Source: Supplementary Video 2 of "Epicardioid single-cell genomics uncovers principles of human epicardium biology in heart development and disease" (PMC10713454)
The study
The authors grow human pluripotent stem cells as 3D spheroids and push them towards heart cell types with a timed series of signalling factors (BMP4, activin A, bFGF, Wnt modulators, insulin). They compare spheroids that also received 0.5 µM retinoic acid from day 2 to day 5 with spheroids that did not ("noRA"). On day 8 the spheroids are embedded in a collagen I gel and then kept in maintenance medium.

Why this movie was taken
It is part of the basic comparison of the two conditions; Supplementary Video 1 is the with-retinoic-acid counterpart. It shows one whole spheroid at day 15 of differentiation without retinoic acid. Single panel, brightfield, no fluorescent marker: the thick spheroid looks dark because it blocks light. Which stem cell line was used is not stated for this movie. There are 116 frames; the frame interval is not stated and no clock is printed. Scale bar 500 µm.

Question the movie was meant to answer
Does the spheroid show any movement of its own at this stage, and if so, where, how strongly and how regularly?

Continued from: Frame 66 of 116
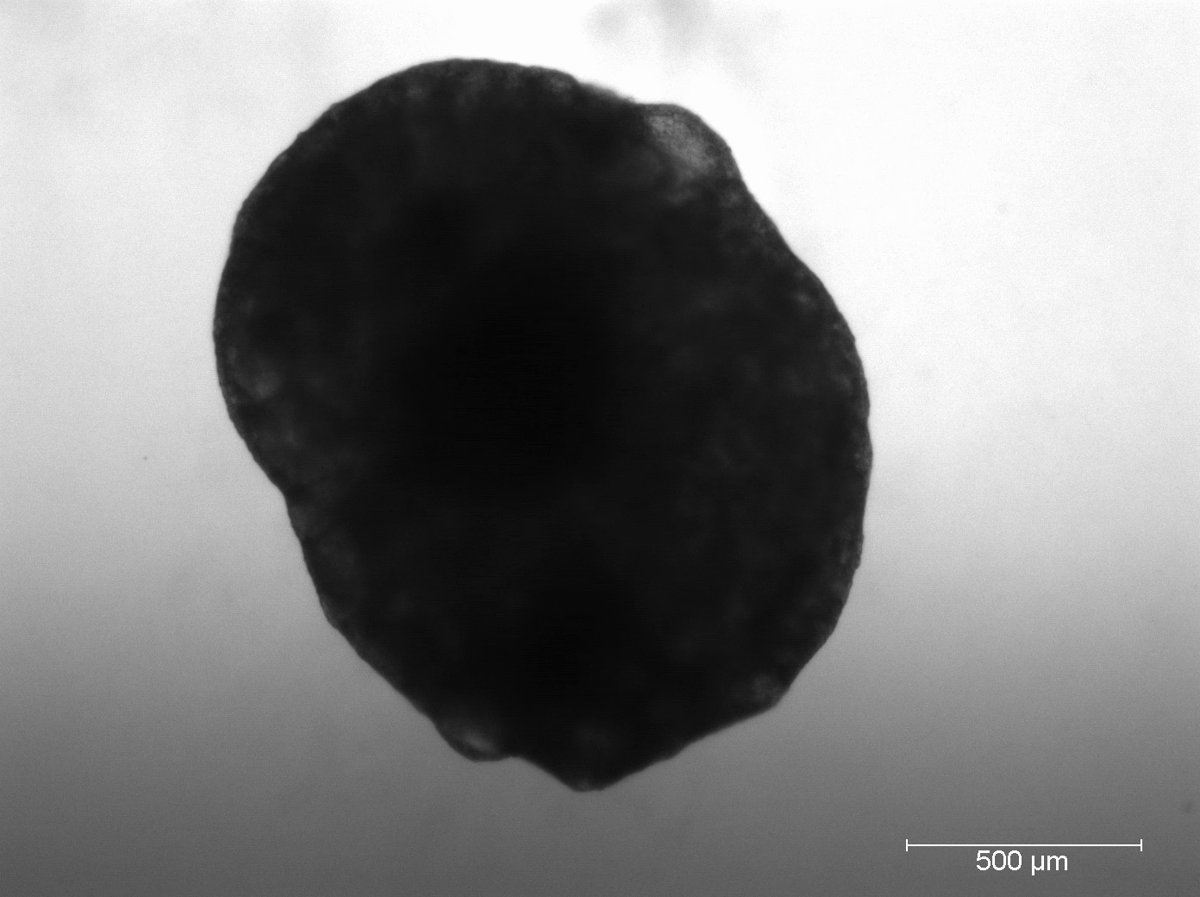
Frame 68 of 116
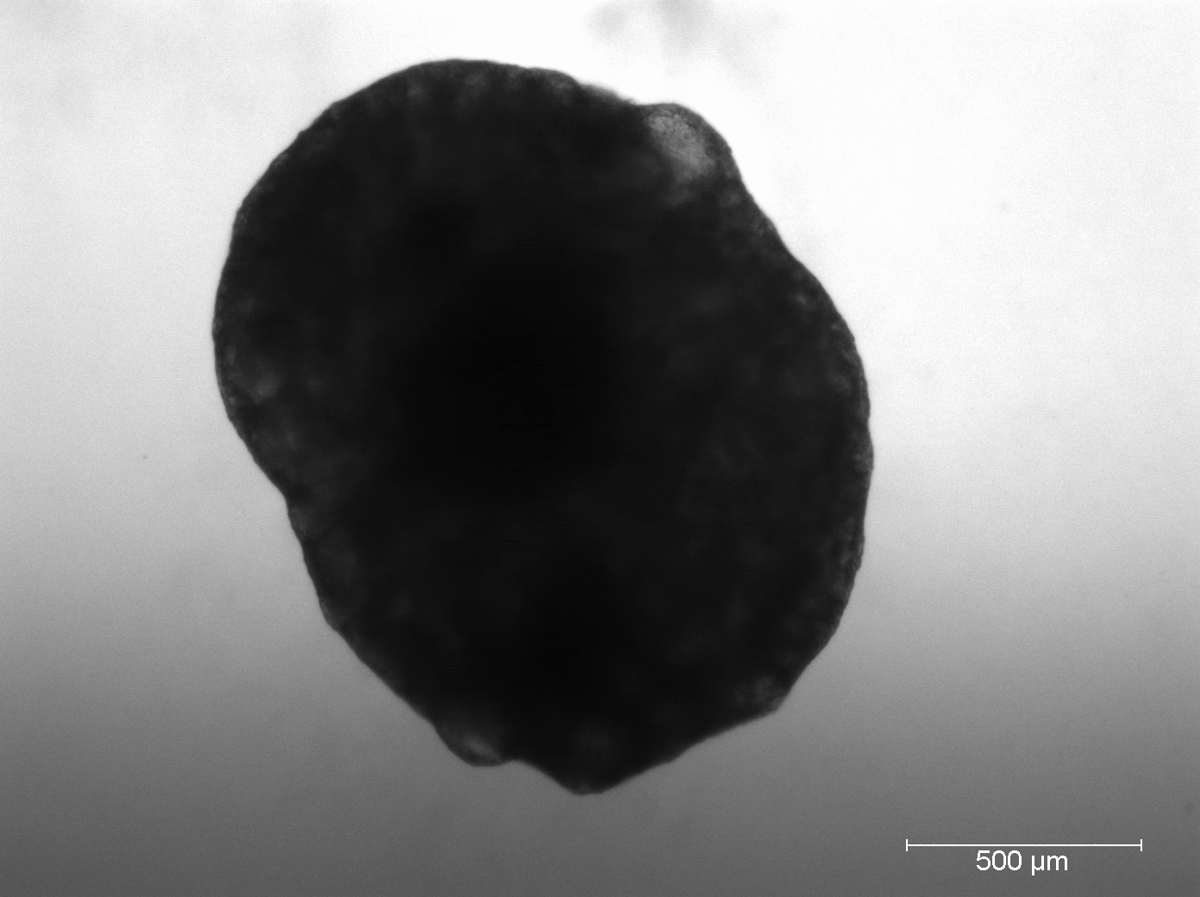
The spheroid relaxes from its third beat, closing another contraction cycle. The pole moves back out by about 6.5 µm, the small blister by about 10 µm and the neighbouring corner by about 7 µm. At the opposite end the large bulge regains its rounded shoulder and its pale interior widens, and the flank next to it falls back by about 3 µm from its outward position.

The return is spread over both frame steps, with about a third of it already made at frame 67, whereas the earlier beats held for longer before recovering. Frame 65 caught shortening partway, so these frames sample the same beat at a slightly later phase; a changed contraction is not needed to explain it. As in the first beat, the corner lets go earlier than the pole. Calcium is probably being cleared from the cardiomyocytes, releasing crossbridges and allowing elastic recoil. A small residual shortening remains.

Three contractions now end in recovery at the same sites, supporting weak, regular beating by repeatedly recruited muscle. A period slightly over 31 frames predicts another onset around frames 96 to 97.

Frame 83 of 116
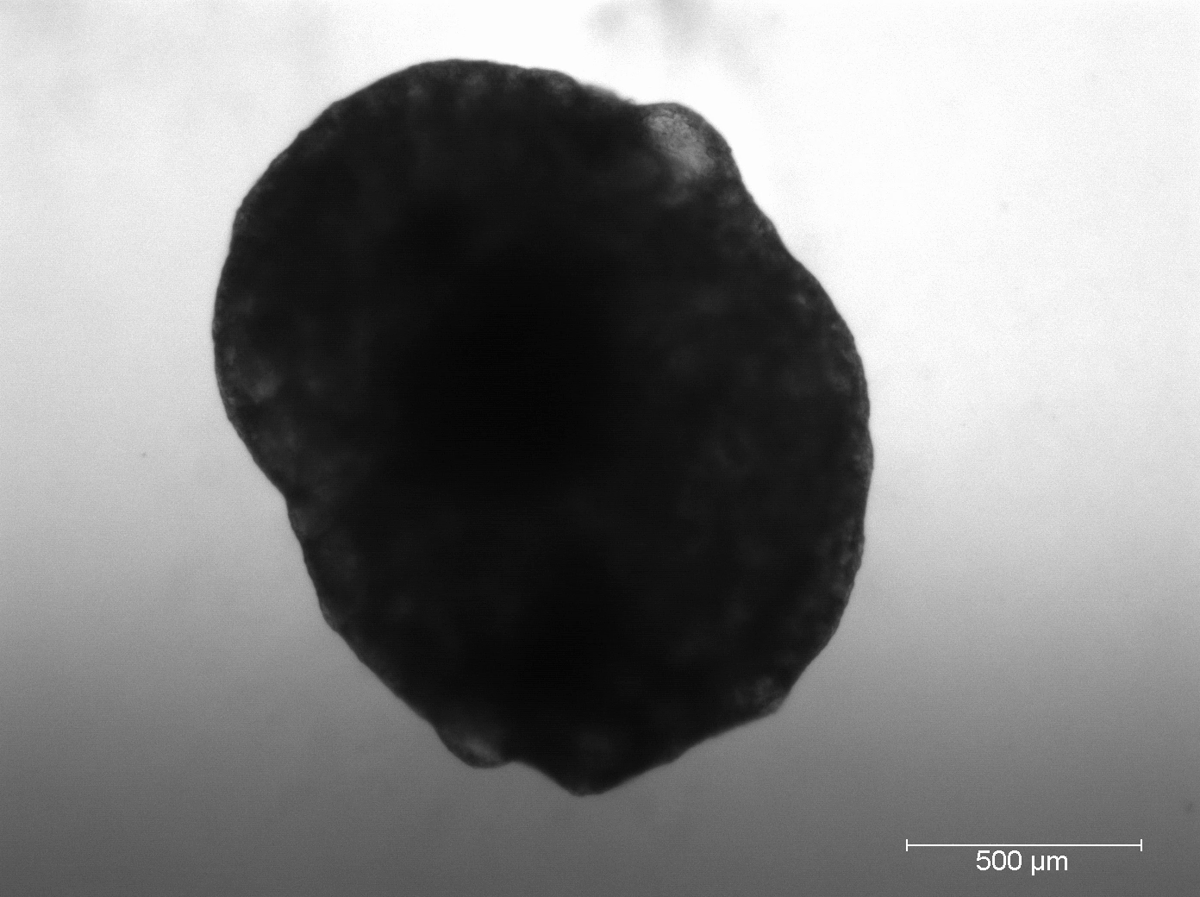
The spheroid rests after its third beat, with no extra contraction visible between the regular ones. The pole, small blister and neighbouring corner stay within about 2 to 3 µm of where they settled at frame 68, the large bulge keeps its rounded shoulder, and the broad flank does not move. The small residual shortening suggested at frame 68 was therefore slight at most: relaxation was nearly complete by then, and the tissue has returned to its resting outline for a third time.

The cardiomyocytes are probably back in diastole, with calcium low, while the rhythm-setting cells depolarise slowly toward threshold. A lack of visible early beats fits one dominant pacemaker-like source better than several competing ones, although a very brief or deep twitch could be missed. Only 18 frames have passed since the third onset, so this pause is expected; the prediction for frames 96 to 97 still stands.

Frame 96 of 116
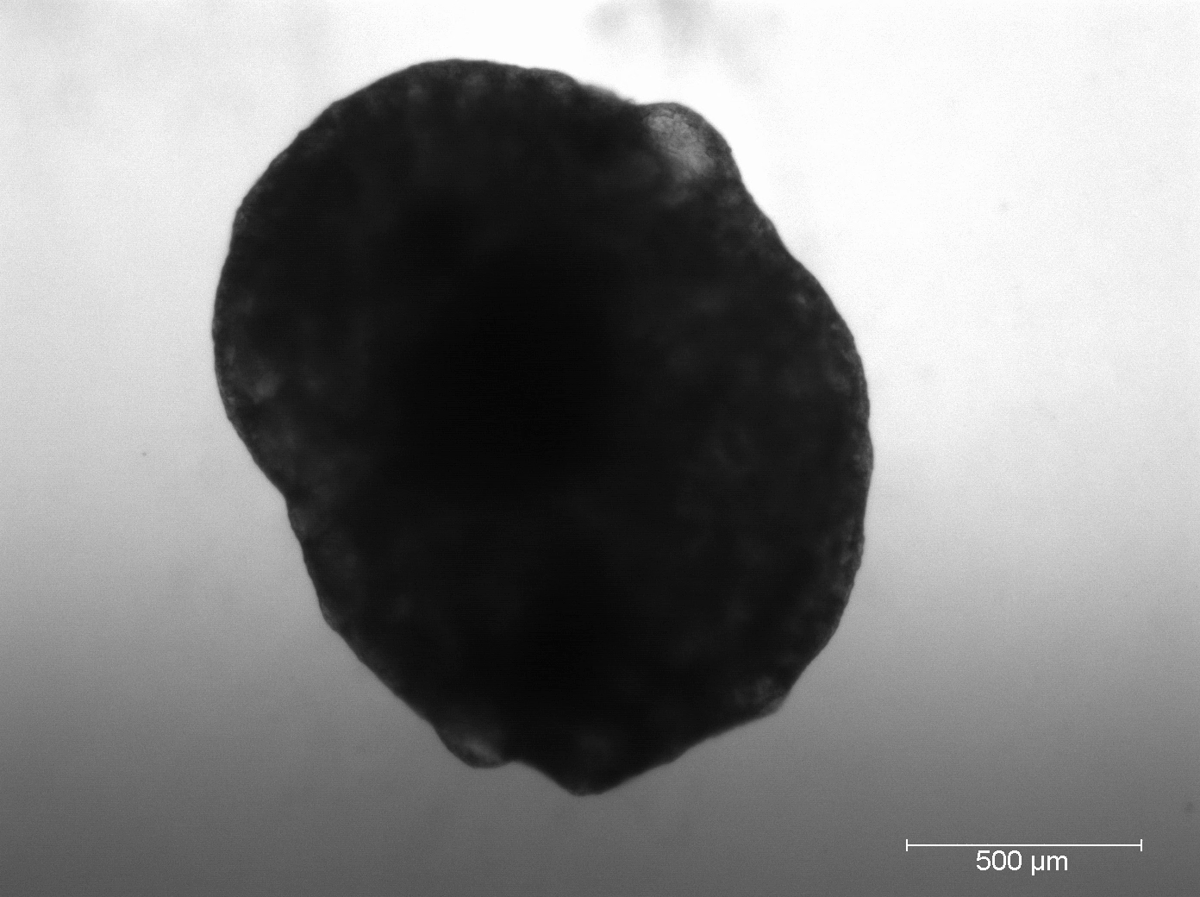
The spheroid is still at rest at frame 96, so its fourth beat has not visibly begun. The pole, small blister and neighbouring corner keep their resting outline, and the large bulge keeps its rounded shoulder and the shape of its pale interior. No extra twitch appears in the frames examined since 83.

The wait is now 31 frames from the third onset, equal to both measured intervals, so the rhythm-setting cells are probably close to threshold while the coupled cardiomyocytes stay in diastole with calcium low. The absence of shortening here does not mean a missed beat. Frame 65 probably caught the third beat only partway through shortening, as expected if the period slightly exceeds 31 frames and each onset falls a little later relative to the frames. An onset at frame 97 would fit that steady rhythm; a delay of several frames would instead suggest slowing or failed excitation.

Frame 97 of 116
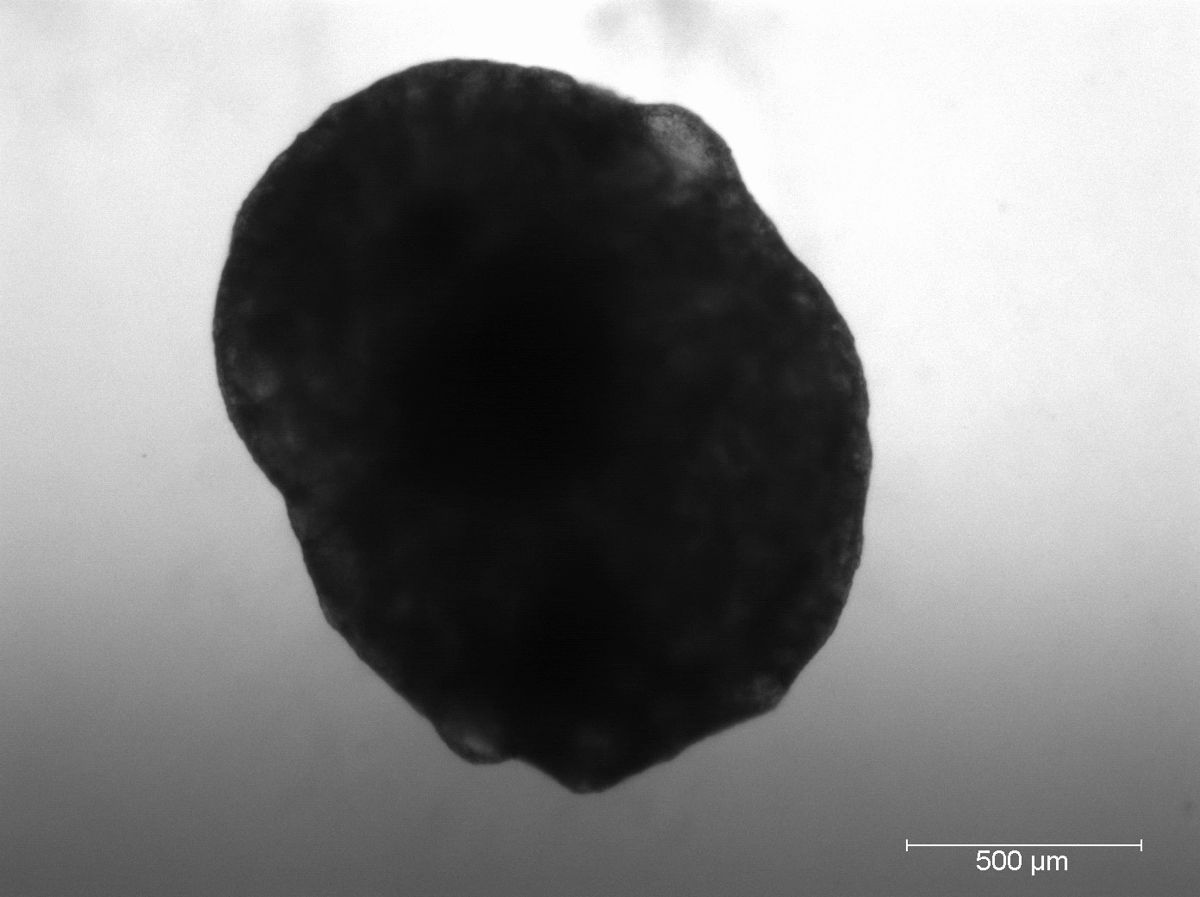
The spheroid starts its fourth beat on the predicted frame. After staying relaxed through frame 96, the pole draws in by 3 to 4 µm within one frame step, the small blister by about 8 µm and the neighbouring corner by about 5 µm. At the opposite end the large bulge dips by about 3 µm and its pale interior is pulled out of shape, while the flank next to it is pushed outward by about 2 µm. Compared with the peak of the third beat, the bulge end is almost fully drawn in but the pole is less than halfway, so the bulge end leads again.

Successive onsets are now 31, 31 and 32 frames apart, a mean of about 31.3. This supports a period slightly longer than 31 frames, and it argues against clear slowing or failed excitation. A stable pacemaker-like source, perhaps nearer the bulge end, is probably reaching threshold at a steady rate and triggering calcium release and sarcomere shortening in the same coupled cardiomyocytes. Without added retinoic acid, the tissue therefore sustains weak but regular movement. Relaxation from this beat has yet to be seen.

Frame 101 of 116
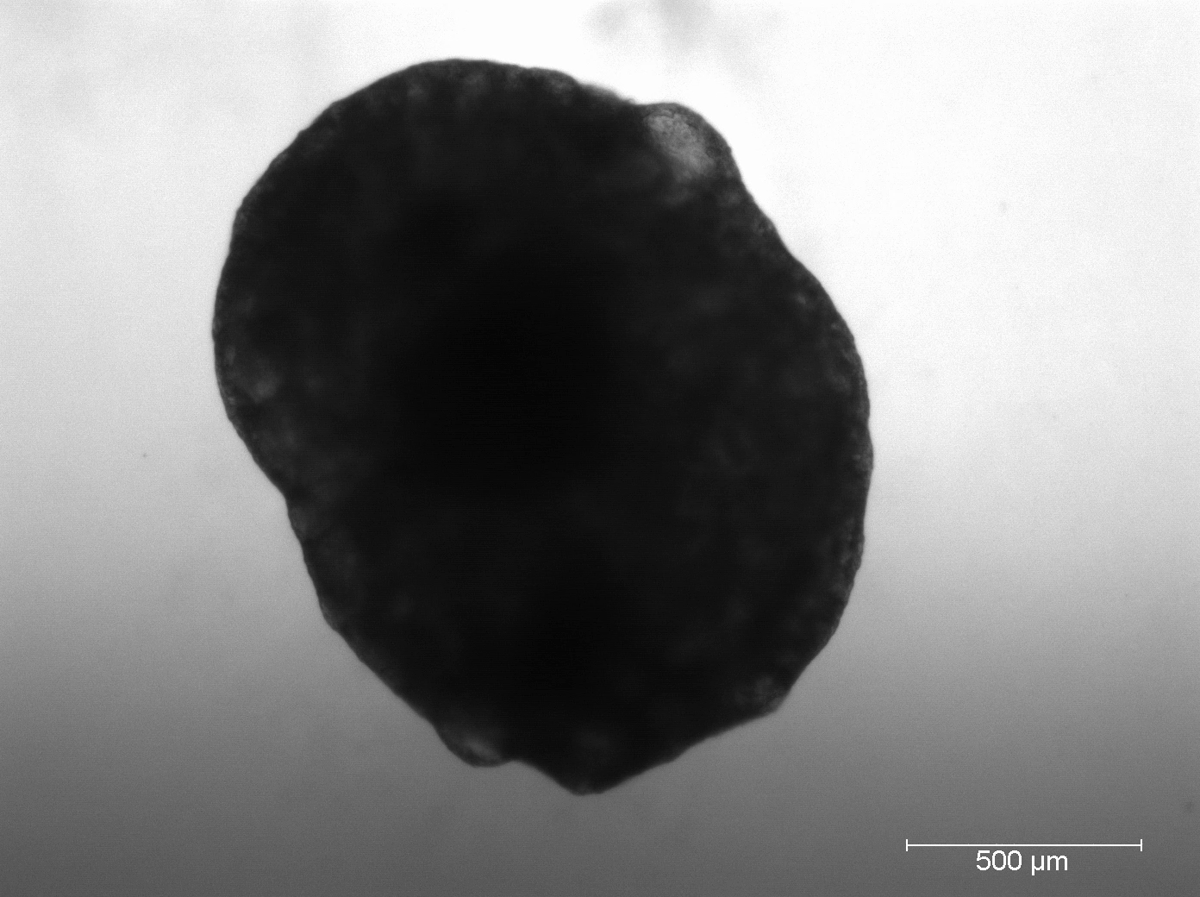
The spheroid reaches the peak of its fourth beat at frame 98 and then relaxes at the same sites as before. At frame 98 the pole draws in by a further 5 µm and the small blister by a further 6 µm, while the large bulge, already almost fully drawn in, hardly moves. This repeats the order of the third beat: the bulge end first, the pole later. About half of the movement is undone at frame 99, and by frame 100 the pole has moved back out by nearly 7 µm, the corner by about 6 µm and the blister by about 11 µm. The bulge regains its rounded shoulder, and the flank next to it falls back by about 3 µm. Frame 101 adds less than 1 µm.

Calcium is probably being cleared from the cardiomyocytes, letting crossbridges detach and the tissue recoil. Visible movement again fills only about a tenth of the cycle, so the rhythm is slow relative to each contraction. At this period the next onset would fall near frame 128, after the movie ends; continued rest to frame 116 would therefore be expected.

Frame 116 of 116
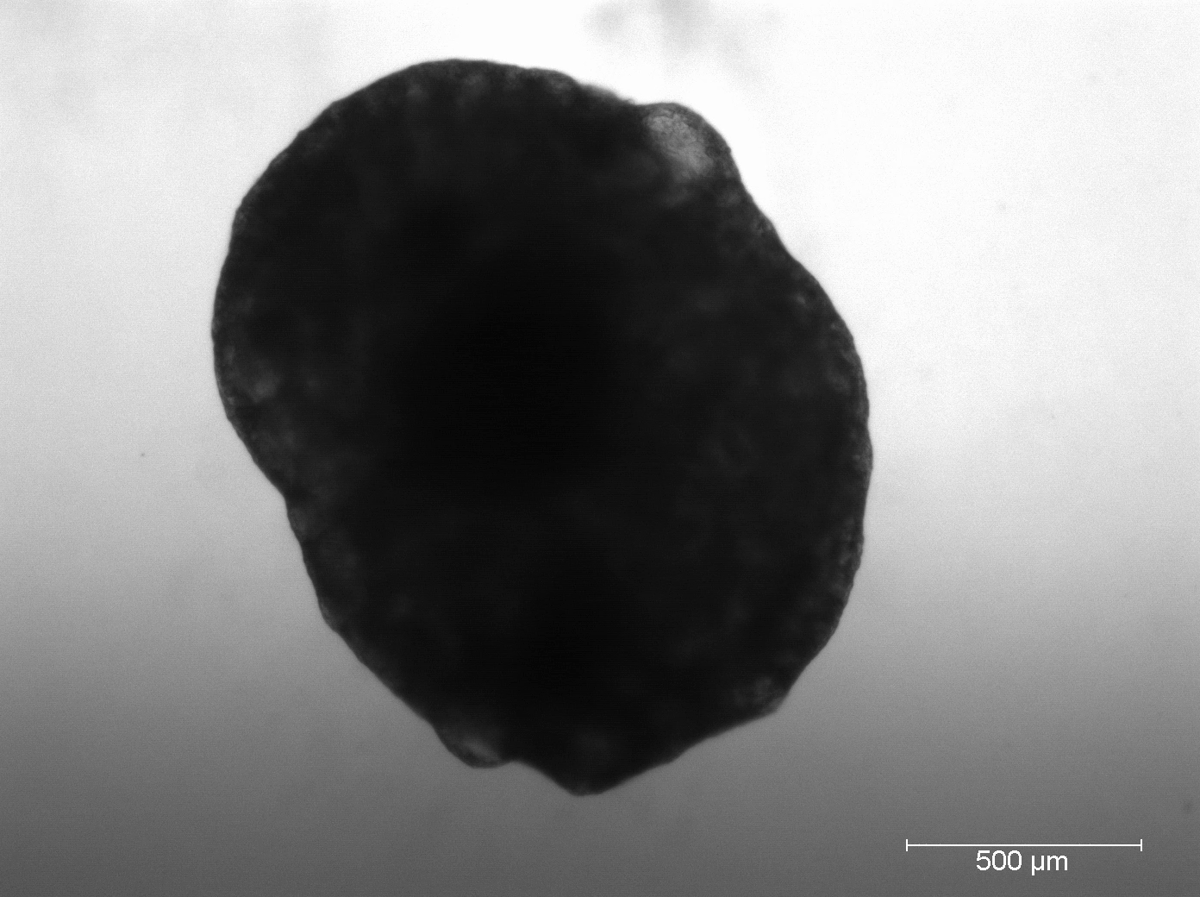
The spheroid ends the movie at rest after its fourth beat, as the period predicted. From frame 101 to 116 it keeps its shape, with only 1 to 2 µm of movement of the whole body. Only 19 frames have passed since the last onset, so the cardiomyocytes are probably in ordinary diastole, with low calcium and pacemaker-like cells depolarising toward threshold.

Over the whole movie, tissue made without retinoic acid moves on its own: four beats, 31 to 32 frames apart, each returning to nearly the same resting shape. Surface displacement is largest around the pole, about 7 to 13 µm, and only 2 to 4 µm at the bulge, while the flank next to the bulge is pushed outward by 3 to 5 µm; the silhouette shrinks by about 0.7%. The bulge end moves slightly before the pole. One dominant pacemaker driving coupled cardiomyocytes is the simplest explanation, perhaps with excitation travelling toward the pole, though the opaque core hides where beats start and how much muscle contracts. The real rate, and whether the missing retinoic acid makes the beat weak, cannot be judged from this movie alone.

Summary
This spheroid is human heart-lineage tissue that, without added retinoic acid, still contracts rhythmically by itself. Clear shortening begins at frames 3 (with a faint start at 2), 34, 65 and 97. Each time the third of the tissue around the pole, with its blister, corner and adjoining flank, draws inward by 7 to 13 µm. The translucent bulge at the other end dips by 2 to 4 µm and the flank next to it is pushed outward by 3 to 5 µm. The silhouette shrinks by about 0.7%. Most of this is undone by frames 5, 36, 68 and 100, and the rest fades over a few more frames.

Cardiomyocytes probably produce this: a spontaneously firing group reaches threshold, gap junctions spread excitation, calcium release shortens sarcomeres, and calcium removal lets the tissue recoil. The movie shows only the mechanical result, not the calcium, the pacemaker or the conduction path. At frames 56 and 57 the whole spheroid is pushed 7 to 8 µm as one piece, then eases back; smaller shifts of 1 to 3 µm occur around frames 13, 17, 38, 45, 63 and 87. They do not shrink the silhouette, so they are probably outside disturbances. At frame 116 the tissue ends close to its starting shape.

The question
Yes, the spheroid moves on its own. The movement is strongest around the pole and weak, about 1% of the spheroid's width or less. It is regular over this short record: aligning the four beats gives intervals of about 31.3, 31.6 and 31.8 frames. Frames 1–5, 33–36, 64–68 and 96–101 show the beats; frames 20, 50, 83 and 116 show rest.

The movie answers the question partly. Movement and repetition are clear, but the rate in time is unknown without a frame interval, four beats are few, and the opaque core hides where contraction starts. In the with-retinoic-acid movie, a smaller spheroid (about 0.9 mm) contracts about every 8 to 9 frames and parts of its surface move by up to about 50 µm. With one spheroid each, different sizes and unstated frame intervals, this cannot show what omitting retinoic acid changes.

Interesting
The bulge end leads the pole. Frames 2, 65 and 97 each catch a beat partway, and each time the bulge and dome have covered more of their travel than the pole; the pole also relaxes later than its corner. Excitation may start nearer the bulge, or the pole may be softer or pulled from deeper muscle. The order is fairly certain, the cause is not. Fast voltage or calcium imaging of the whole surface would separate conduction from passive pulling.

The push around frame 57 neither triggers an early contraction nor delays the one at frame 65. This says little about the pacemaker's sensitivity to stretch, because the tissue was moved rather than stretched. In mouse cardiomyocyte cultures, 5% stretch and its release both speed the beat briefly [PMC9541716]. Controlled stretch with calcium imaging would test it here.

Movement occupies only about a tenth of each cycle. Slow pacemaker depolarisation may set the rhythm, rather than prolonged contraction. The timing ratio is fairly certain, the mechanism is not. Voltage and calcium imaging, with HCN-channel block by ivabradine and, separately, ryanodine to disturb store calcium release, could help separate membrane and calcium clocks.

The flank next to the bulge moves outward while the pole draws in. Nearly incompressible tissue must bulge somewhere when it shortens, and this flank may hold fewer cardiomyocytes or be softer; that is a guess. Cleared, whole-mount troponin T staining with sectioning, plus surface strain mapping, would test it.

